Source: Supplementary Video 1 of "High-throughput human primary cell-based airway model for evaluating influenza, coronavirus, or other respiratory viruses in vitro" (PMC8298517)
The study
The authors grow human primary bronchial epithelial cells at an air-liquid interface (ALI) in a plate of 96 small culture devices (PREDICT96-ALI), with medium pumped below the membrane, and use the tissues to study respiratory virus infection and antiviral drugs.

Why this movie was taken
It is part of the basic description of the healthy tissue model before infection; ciliary beat is one of the criteria used to score tissue maturity. The tissue comes from donor DH01 (donor D, cells brushed from a healthy volunteer at bronchoscopy) and was grown for 28 days at ALI. Single grey panel, no fluorescent marker described; the light mode is not stated for the video, but related stills in the paper are phase contrast, en face. Magnification 40x, captured at 100 frames per second (10 ms apart at capture; whether the file keeps every captured frame is not stated). No scale bar or clock. The black lower part of the last frame is probably a file fault.

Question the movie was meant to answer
Is there ciliary motion in the mature tissue, and if so, where in the field and with what pattern?

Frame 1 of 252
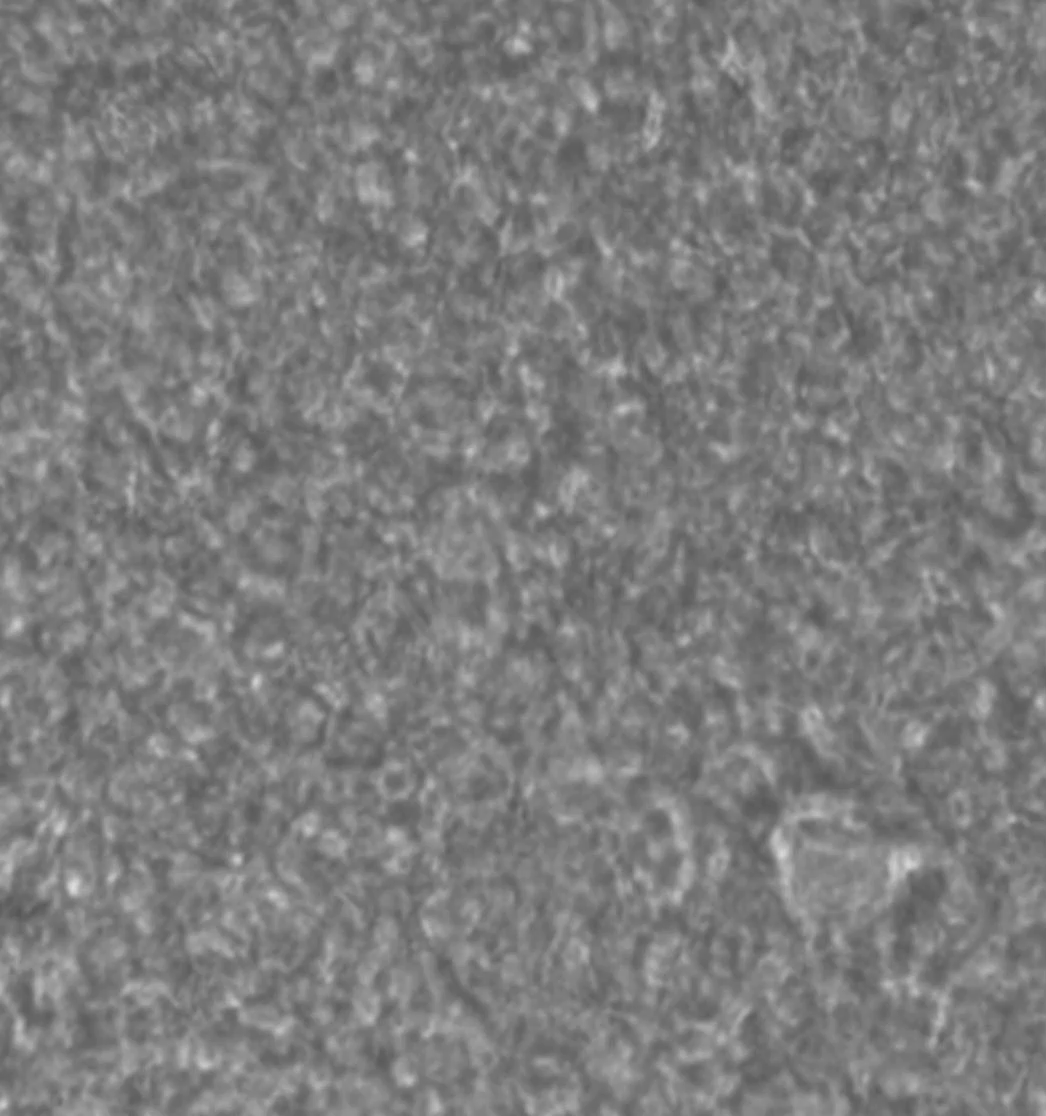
This is a human bronchial epithelium, grown from one donor's basal progenitor cells and exposed to air on its apical side for 28 days while medium feeds it from below. In such cultures basal cells renew the layer, secretory cells release mucins and fluid, and multiciliated cells each carry a few hundred motile cilia on their apical surface. Dynein motors, powered by ATP, slide the microtubule doublets of each cilium to bend it; coordinated strokes move mucus and trapped particles, including viruses, out of the airway. In other work, human bronchial cilia beat at about 11 Hz on average in freshly brushed cells (PMC8469815) and about 18 Hz in air-liquid cultures (PMC5799192), so one cycle would span roughly 5–9 frames if every captured frame was kept. The movie asks which cells beat, and whether neighbours beat together.

At this moment the tissue appears to be a continuous layer, with fine, grainy contrast across the field and no obvious gap. That grain probably mixes apical projections, cell contents and mucus, and cell borders are hard to trace. One large, pale, bright-rimmed body toward the lower right could be a swollen or shedding cell, or trapped mucus. A single still cannot tell cilia from microvilli or granules, so beating remains unproven until local contrast is seen to fluctuate.

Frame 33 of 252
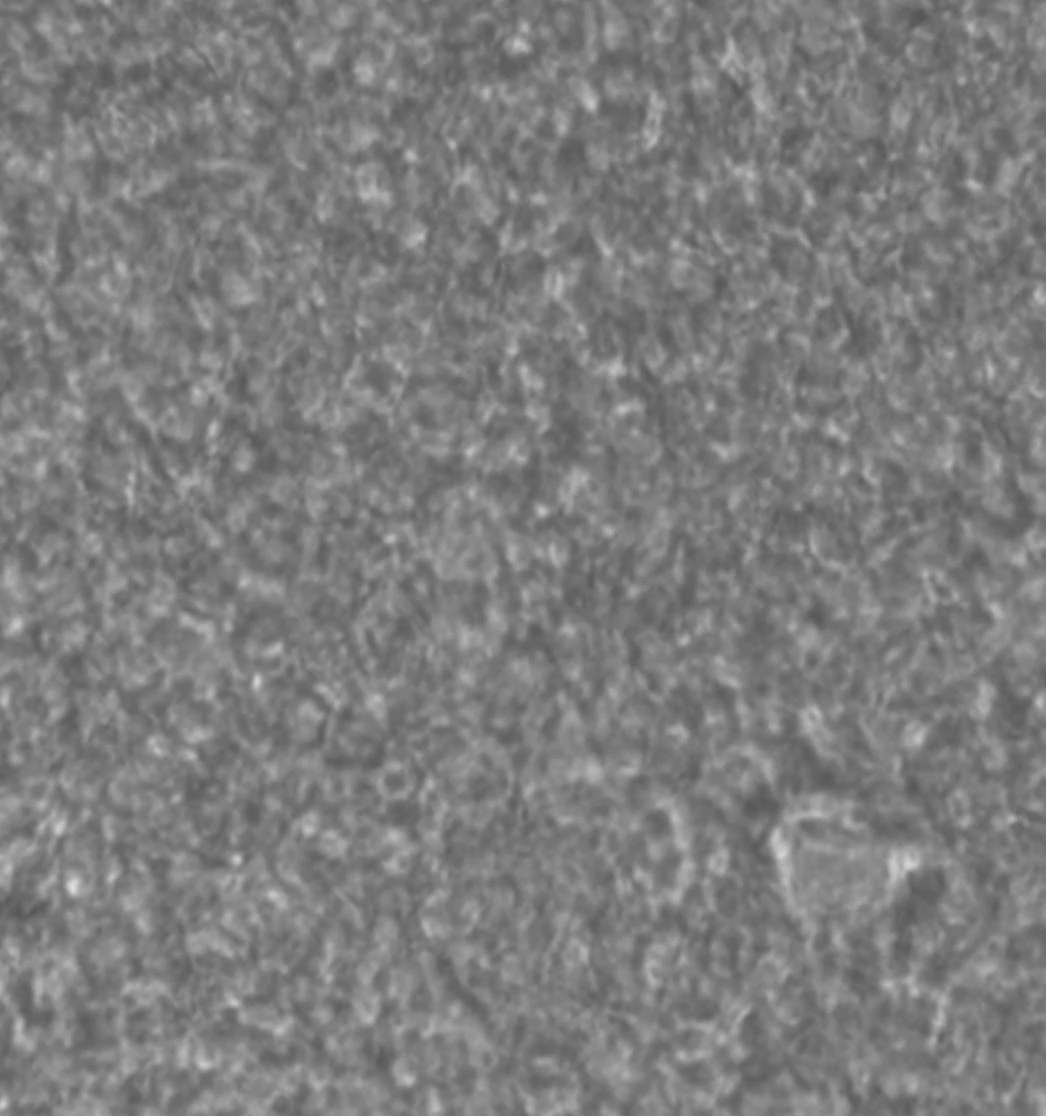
Multiciliated cells are beating across the whole field. In at least 38 separate patches, scattered from edge to edge and together covering about a sixth of the surface, fine texture darkens and brightens again every 3–5.5 frames, while the surface between them stays almost unchanged. Each patch is compact, mostly about 7% of the field's width, which fits the apical surface of one multiciliated cell or a few touching ones. Over these 32 frames they complete roughly 6–10 cycles. Regular, repeated change confined to cell-sized areas is what cilia sweeping over anchored cells produce; noise, drift or a focus shift would not respect those borders.

The strongest beating lies between the arc-shaped structure and the large pale body, where a dark oval outline sharpens and blurs about every four frames. If every captured frame was kept, the patches run at about 18–32 Hz, with a median near 24. That is at or above the 18 Hz reported for bronchial cultures (PMC5799192), so either these cilia beat fast or the file dropped frames.

The large pale body does not beat or change shape. Nothing is carried along the surface between the patches.

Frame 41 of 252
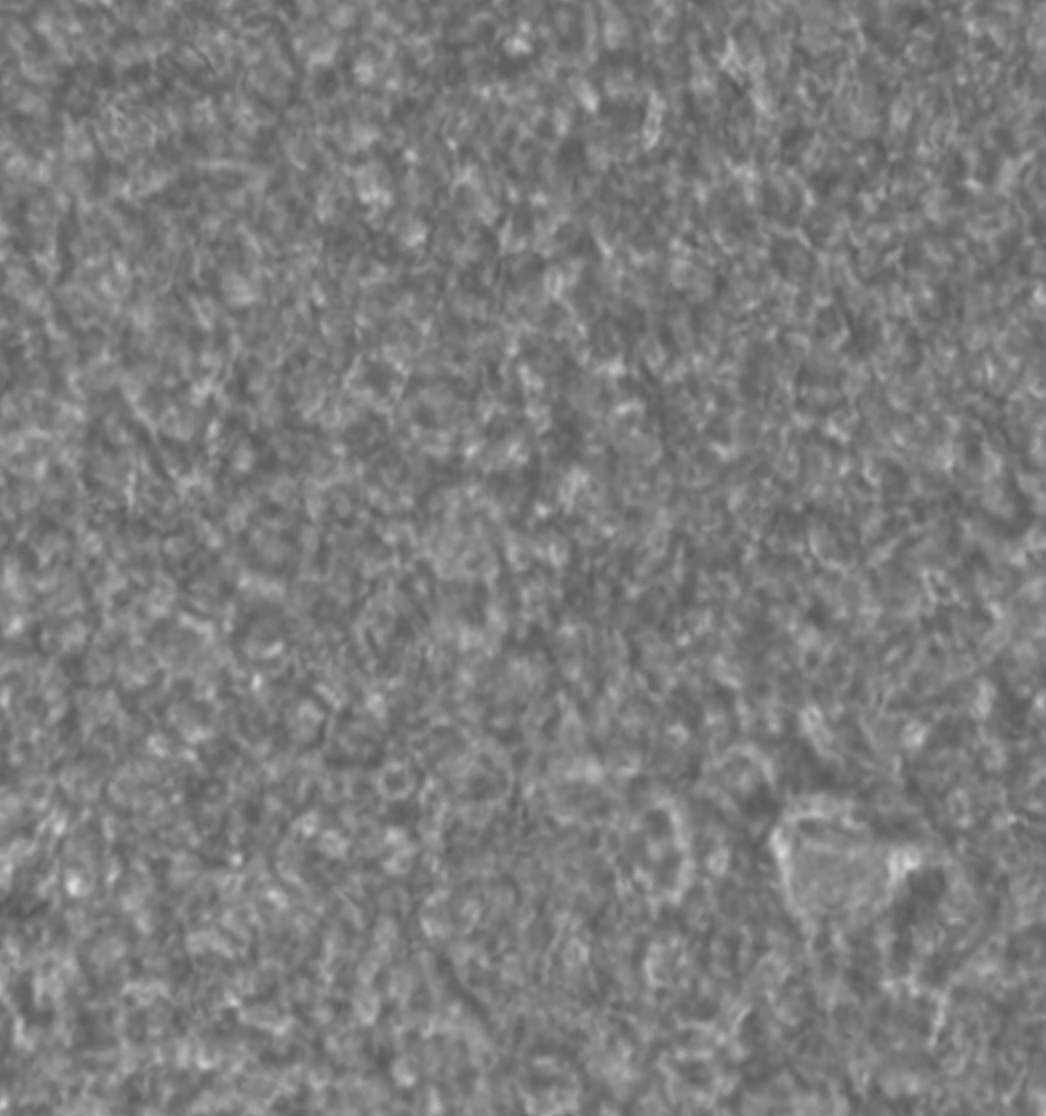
The multiciliated cells keep beating in the same patches, each completing about 1.5–2.6 cycles in these eight frames. Even this short stretch picks out every patch seen earlier, because change inside them is about seven times that of the surface between, so the beating is real and steady.

The cells do not share one rhythm. Around the pale rounded patch, the cell group on its right takes about 3.1 frames per cycle, those on its left about 4, and one further up and left about 5.4. Cells at different rates drift in and out of step, so no wave can pass steadily from one to the next. In other bronchial cultures, cilia on one cell share a frequency (PMC5799192), so these differences probably arise between cells, from their own ATP supply, calcium or cilia length, or from local mucus load; the movie cannot say which.

The oblique dark bars below and left of the pale rounded patch lie within one of these beating patches. The bars themselves hold their place while the texture around them flickers. The large pale body stays still.

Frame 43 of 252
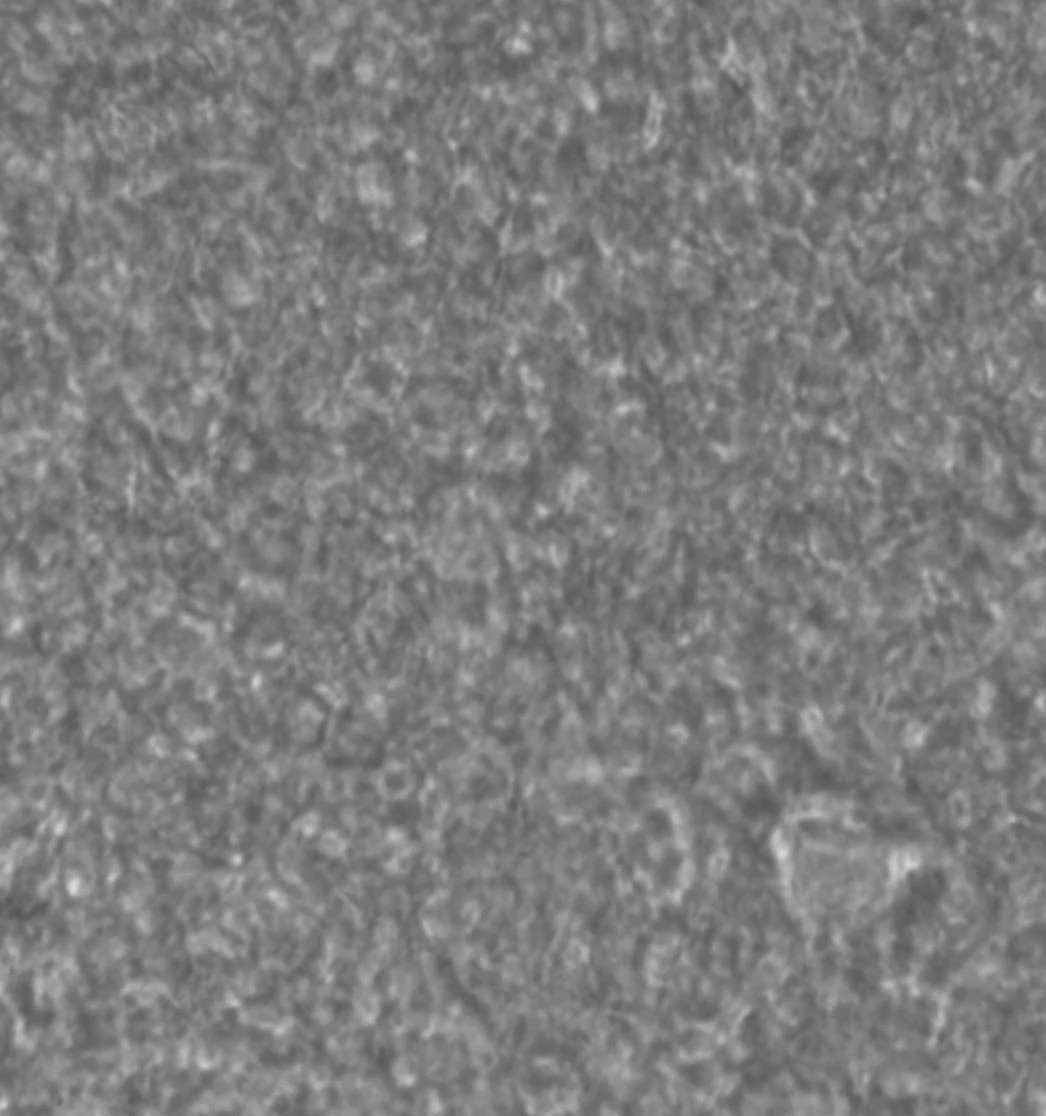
The beating cells are caught at another point of their strokes, while the layer between them stays put. Two frames hold only about 0.4–0.65 of a cycle at the rates seen so far, yet texture in nearly all the patches differs between the end points about three times more than elsewhere. That is expected of cilia partway through a stroke, so the change is ciliary and not flicker; the rate cannot be read from two images.

The patch with the oblique bars takes part like the others. Cell-scale landmarks, the small ring and the large pale body hold their positions, as expected of cells anchored to each other and to the membrane.

The frame between is partly lost through a file fault, and frame 43 reproduces frame 1. The step is therefore probably a return to the start of the clip, and compares strokes at unrelated phases.

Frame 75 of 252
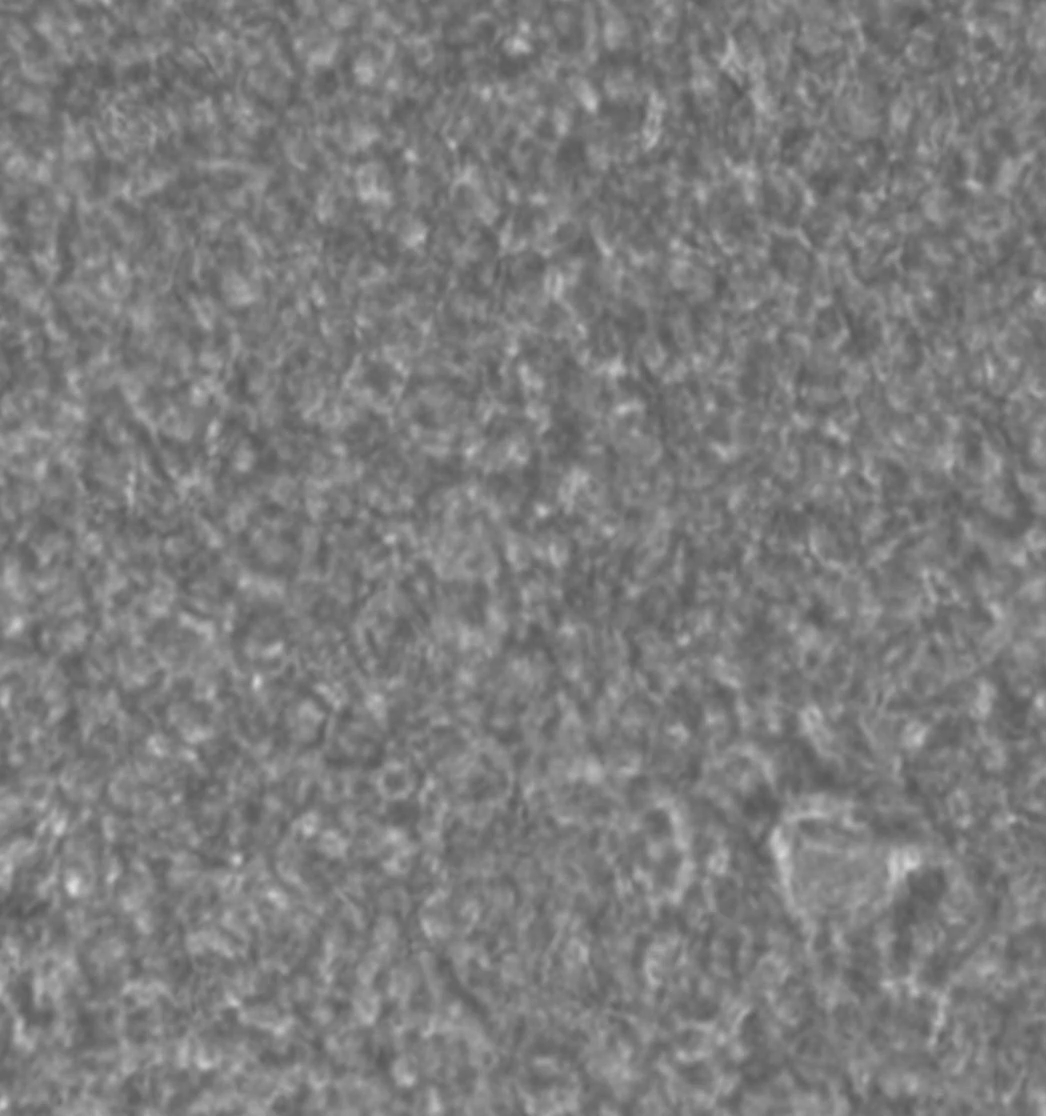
The multiciliated cells go through the same strokes again. Each patch repeats, frame by frame, the sequence it showed in frames 1–33. Cells that beat at different rates, from about 3 to 5.5 frames per cycle, could not all return to the same phases by chance, so this is the first recording replayed. It confirms that the changes belong to the tissue image and are not noise added by the file, but adds no new strokes.

The stretch holds about 6–10 cycles per cell. Activity is again widespread: the scattered patches flicker strongly, including the one containing the oblique dark bars, while the surface between them, the small ring and the large pale body hold their outlines. The non-beating area probably includes secretory cells, although cilia out of focus would also look still. In other airway epithelia, Notch signalling between adjacent cells makes one secretory and leaves the other multiciliated (PMC10202488), which could contribute to this scattered arrangement.

Nothing is carried along between the patches, perhaps because no loose particles lie in focus.

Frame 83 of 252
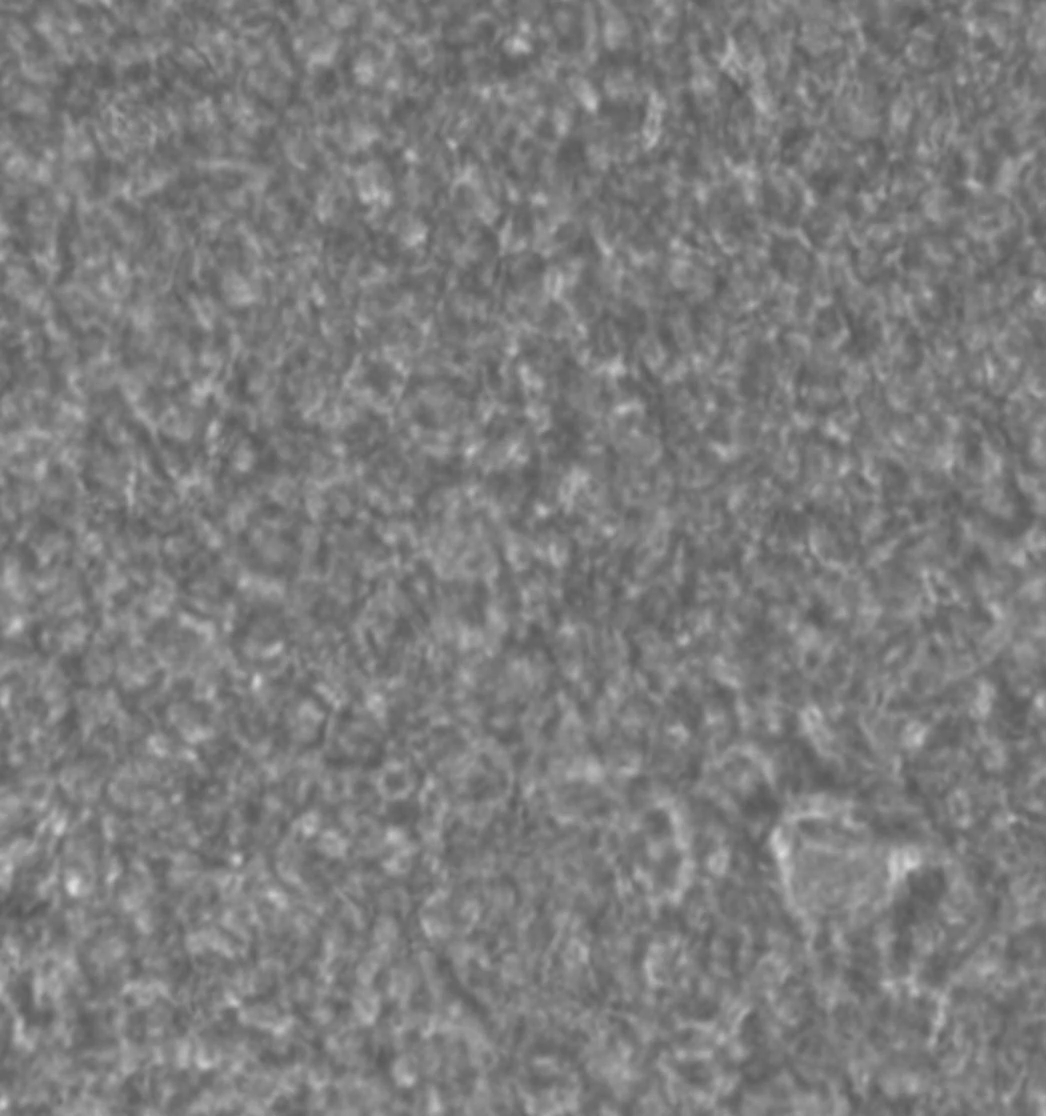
The scattered multiciliated cells keep beating, each through about 1.5–2.6 cycles in these eight frames. Change inside the patches is again about seven times that of the surface between, and it is seen in every patch, including the one with the oblique dark bars. Activity is therefore spread over the field, not isolated beside the pale rounded patch.

Within a patch, bright and dark spots reverse at the same rate but not together: neighbouring spots are often half a cycle apart. Cilia that bend over a fixed surface move contrast from one spot to the next, so this is expected even if they strike in unison. It also means the pattern seen from above does not give stroke direction by itself.

These frames match frames 33–41 and add no new strokes. The bright granule and forked structure close to the bars keep their shape, which argues against a focus shift.

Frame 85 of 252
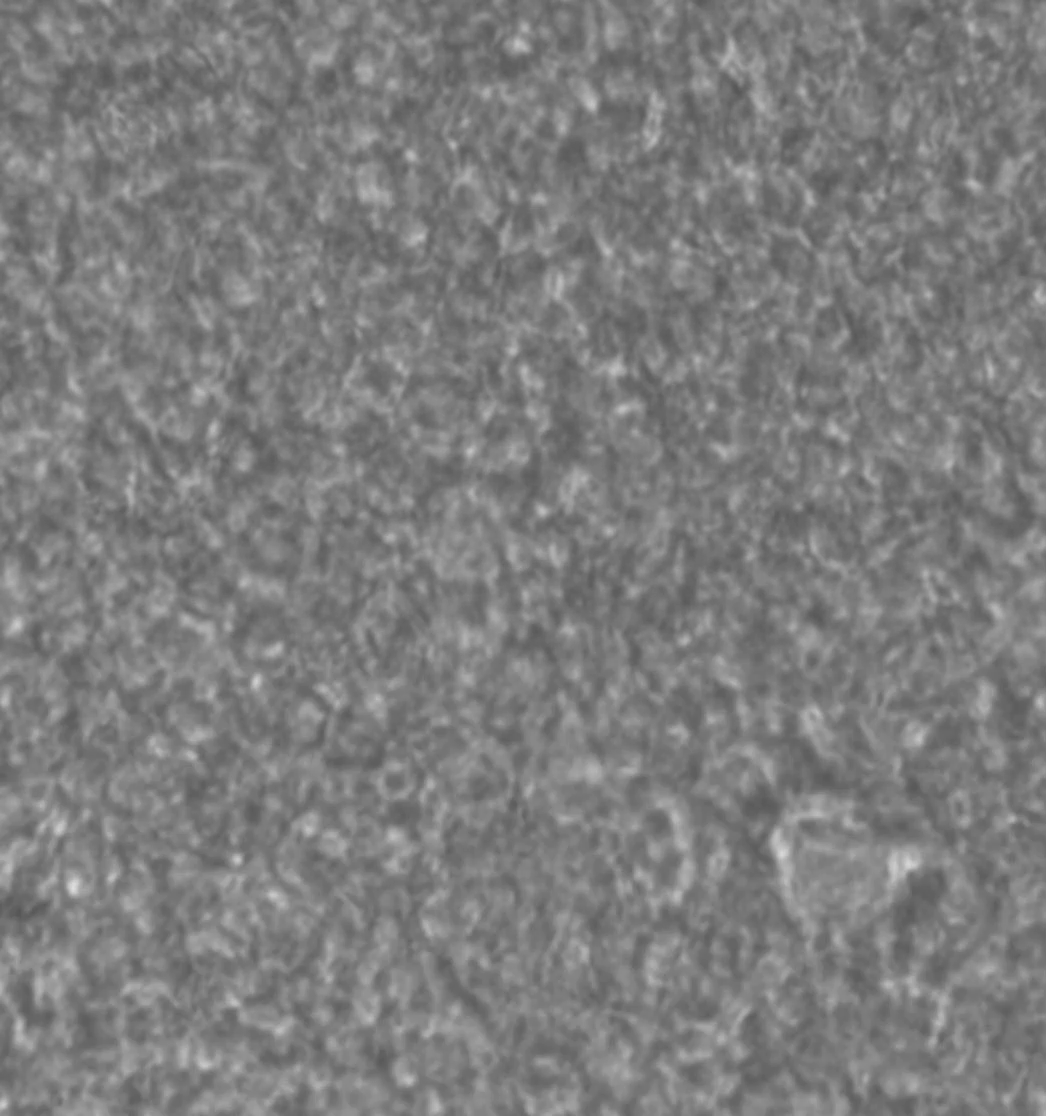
The beating cells again appear at two different points of their strokes, while the tissue between them matches. Nearly all the patches differ across this pair, by about three times the change elsewhere; the patch with the oblique dark bars is one of them. The large pale body and other cell-scale landmarks stay in place.

The partial loss of the image at frame 42 has returned at frame 84, and the strokes in frames 43–83 repeat those in frames 1–41. The recording is therefore a clip of 42 frames, the last one damaged, now starting its third showing. This step goes from the end of the clip back to its start, not 20 ms forward. The tissue itself was observed for only about 0.42 s, if every captured frame was kept, in which each beating cell completed about 7–13 cycles.

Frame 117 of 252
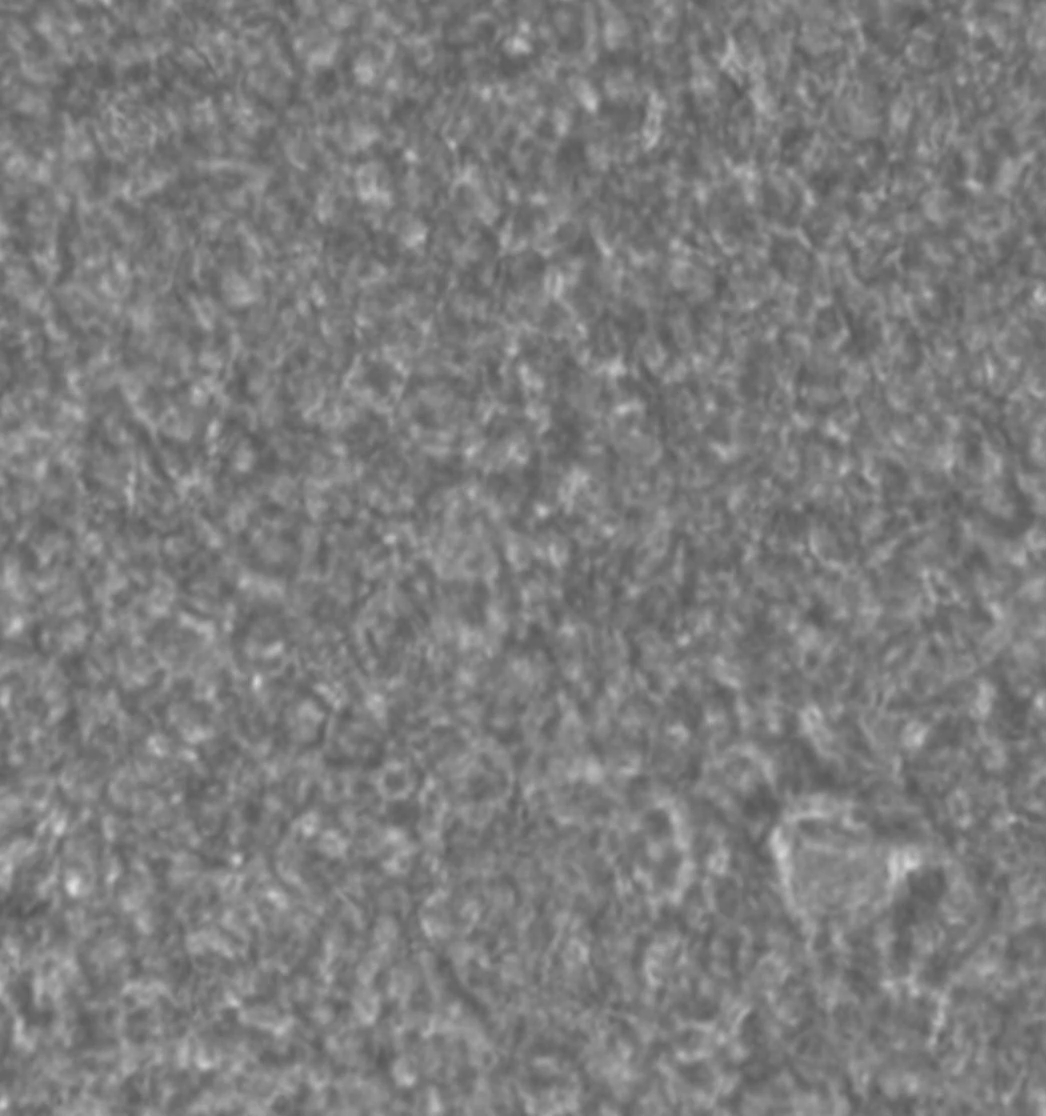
The multiciliated cells beat throughout this stretch, in the same scattered patches, as the clip's frames 1–33 are shown a third time. Each goes through about 6–10 cycles. Patches near the pale rounded patch, beside the large body and toward every edge are active, so motile cells are distributed over the field, singly or in small groups, and not gathered in one zone.

The beating covers about a sixth of the surface, or 10–22% depending on how faint a flicker is counted. In other bronchial cultures, 20–30% coverage was enough for mucus to circulate across a whole chamber (PMC5799192), so a sparse arrangement like this is not necessarily an immature one. Focus also limits what is counted, and cells with faint cilia would be missed.

The amplitude of beating does not fade or grow over the clip. The small ring, the arc-shaped structure and the large pale body keep their outlines, and nothing is carried along the surface.

